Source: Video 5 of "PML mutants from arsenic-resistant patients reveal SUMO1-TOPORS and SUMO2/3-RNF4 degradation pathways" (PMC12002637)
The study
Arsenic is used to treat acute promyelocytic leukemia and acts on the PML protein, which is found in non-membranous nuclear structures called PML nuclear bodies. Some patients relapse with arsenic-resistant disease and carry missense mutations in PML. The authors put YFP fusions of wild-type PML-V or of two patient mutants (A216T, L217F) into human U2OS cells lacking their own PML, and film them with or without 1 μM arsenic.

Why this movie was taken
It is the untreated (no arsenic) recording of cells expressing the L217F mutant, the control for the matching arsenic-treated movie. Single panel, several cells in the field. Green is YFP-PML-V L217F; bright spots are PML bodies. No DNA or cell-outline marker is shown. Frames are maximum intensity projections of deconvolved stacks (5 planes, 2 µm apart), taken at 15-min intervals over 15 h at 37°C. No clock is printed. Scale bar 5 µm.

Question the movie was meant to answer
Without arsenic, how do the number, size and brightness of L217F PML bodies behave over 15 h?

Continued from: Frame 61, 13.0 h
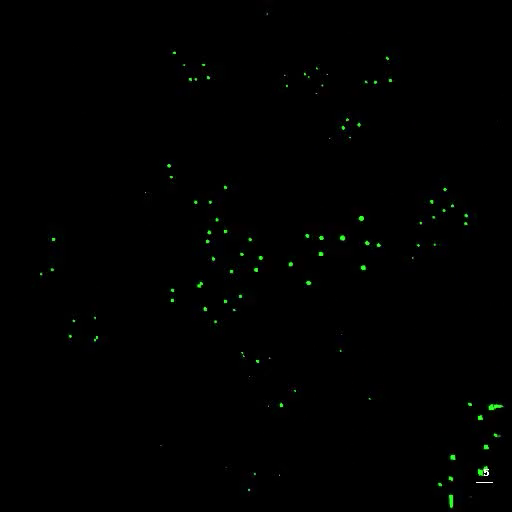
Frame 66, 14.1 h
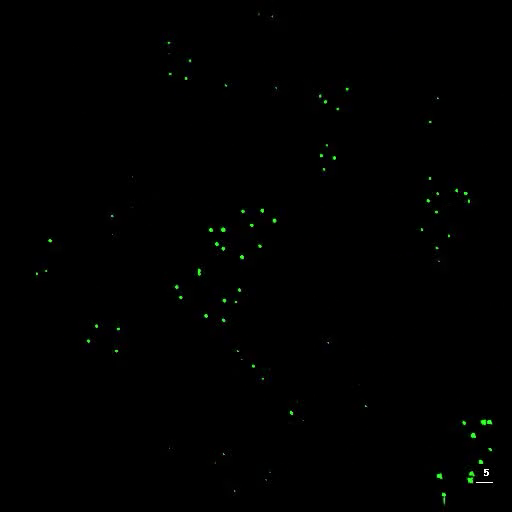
Two neighbouring cells lose their large L217F bodies and may be entering mitosis one after the other. Right of the central ten, the nearer five go by 13.4 h, leaving four mostly where the farther group lay; only two small bodies remain at 13.6 h, faint by 13.9 h and gone by 14.1 h. Dispersal or rounding out of the imaged depth at division would fit, as before. No daughter clusters have appeared, but the earlier ones took about an hour, so true loss remains possible and is not yet testable. A dimmer group above the central set dwindles similarly, from about five bodies to none in place. Exit across the field edge cannot explain these losses.

Above the right-hand eleven, one or two small bodies appear from 13.4 h near where the array vanished at 12.5 h, which favours division or refocusing there over migration away.

The central ten all persist while turning steadily by about 55-60° as one array, so I now read them as one nucleus. The right-hand eleven also persist, arguing against field-wide clearance.

Left of the central ten, the touching pair appears single at 13.6 h but is two-lobed again afterwards, so contact had not become fusion. The far-left doublet now appears single, by fusion or overlap.

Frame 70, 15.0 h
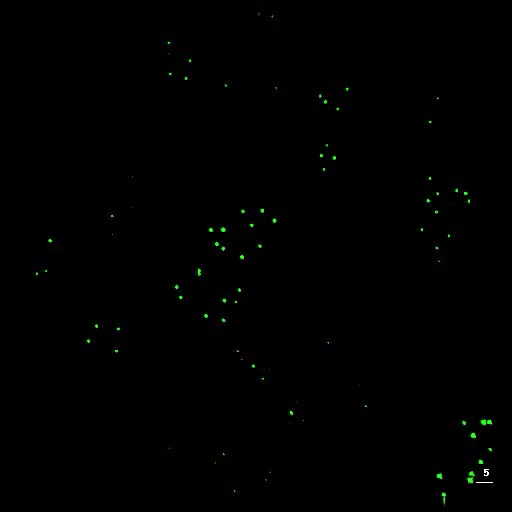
The L217F bodies persist to the end of the recording without arsenic, but the last frame cannot measure late change. It reproduces the 14.1 h image down to the faintest specks, which moving cells could not do, so it is almost certainly a repeated frame. Only 14.8 h is informative. There the central nucleus keeps its ten bodies, the lower central set its five and the right-hand group its eleven.

The first suspected division leaves a lasting result: where the two largest bodies vanished at 7.0 h, two neighbouring groups still show about four small bodies each, as two daughter nuclei would. No daughter clusters appear for the cells right of the central ten that lost their bodies between 13.4 and 14.1 h, leaving mitosis there unproven, and little time remained to see any.

Left of the central ten, the touching pair is still two-lobed, again without complete fusion. The far-left doublet shows two bodies at 14.8 h, so its single spot at 14.1 h was probably overlap rather than fusion.

Overall, untreated L217F bodies are long-lived in nuclei that can be followed. Small gains and probable coalescence change their counts by one or two, and abrupt losses are confined to individual cells, probably through division, focus or migration rather than general degradation.

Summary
PML oligomerises into nuclear bodies, and in these PML-deficient cells the L217F mutant alone forms them. Without arsenic they are long-lived in nuclei that can be followed: the central nucleus goes from ten bodies to twelve and back to ten through 14.8 h, and two right-hand nuclei hold seven and about four from 8.9 h on. Bodies mostly ride with migrating, rotating nuclei, probably held by chromatin. New ones emerge gradually in the central nucleus at 2.5-3.6 h and 5.5-5.9 h, by assembly or refocusing. Some neighbours probably coalesce: one lower nucleus goes from five bodies to four by 5.0 h, then three at 10.2 h, and a row in the central set shortens at 10.0-10.7 h. Other pairs touch, overlap or reopen. Abrupt losses hit single cells. The two largest bodies vanish at 7.0 h; two small-body clusters stand there by 8.2 h and still hold about four each at 14.1-14.8 h. The lower nucleus loses its bodies at 11.1 h, with two loose groups by 12.3 h. Mitosis with PML reassembly would explain both, but no DNA marker confirms it. Right of the central set, ten large bodies disappear between 13.0 and 14.1 h, too late to see daughters.

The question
Partly answered. L217F bodies show no general clearance (compare 0.0, 9.1, 11.6 and 14.8 h). Number changes by only one or two in interphase nuclei. The field total, about 80-100 until 13.0 h, drops to about 70 as whole cells lose their bodies, and is confounded by cells entering, leaving and losing focus. Size stays near 1 µm (median), but the largest bodies, over 2 µm, are lost at 7.0 h. Brightness of the typical body shows no downward trend to 13.0 h, but about a fifth of bodies saturate and the display hides the soluble pool. The file repeats about one image in five: its 54 distinct images cover some 13 h at 15-min spacing, and the 15.0 h frame repeats 14.1 h. An arsenic effect needs the matching movie.

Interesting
1. L217F bodies may disperse at division instead of clumping. In the untreated wild-type recording, one cell's bodies collapse into a few large, bright clumps that stay in view as it divides. Here they drop out of view for up to an hour, and many small ones follow, with roughly half the earlier visible signal. Disrupting B-box 2 is known to abolish mitotic PML aggregates while sparing interphase bodies (PMC6721746). Moderate confidence in mitosis, low in mechanism; focus is an alternative. Test with H2B labelling, deeper stacks and photoconvertible PML.

2. Contact does not ensure fusion. Some pairs become one within 15 min, while a bent row of three near the lower right keeps its lobes from 11.6 to 12.7 h, and a far-left pair single at 10.5 h is double again at 13.0 h. Viscosity, SUMO shell or chromatin restraint may differ. Moderate confidence, since projection can mimic both outcomes. Test with fast 3D imaging, half-body FRAP and wild-type PML-V.

3. Nuclei rotate, sometimes reversibly and in opposite directions next to each other (6.8, 13.0 h), with arrays nearly rigid. Cytoskeletal forces probably turn nuclei whose chromatin restrains the bodies. High confidence in rotation, low in cause. Test with a chromatin label and by disrupting microtubules, actin or LINC complexes.

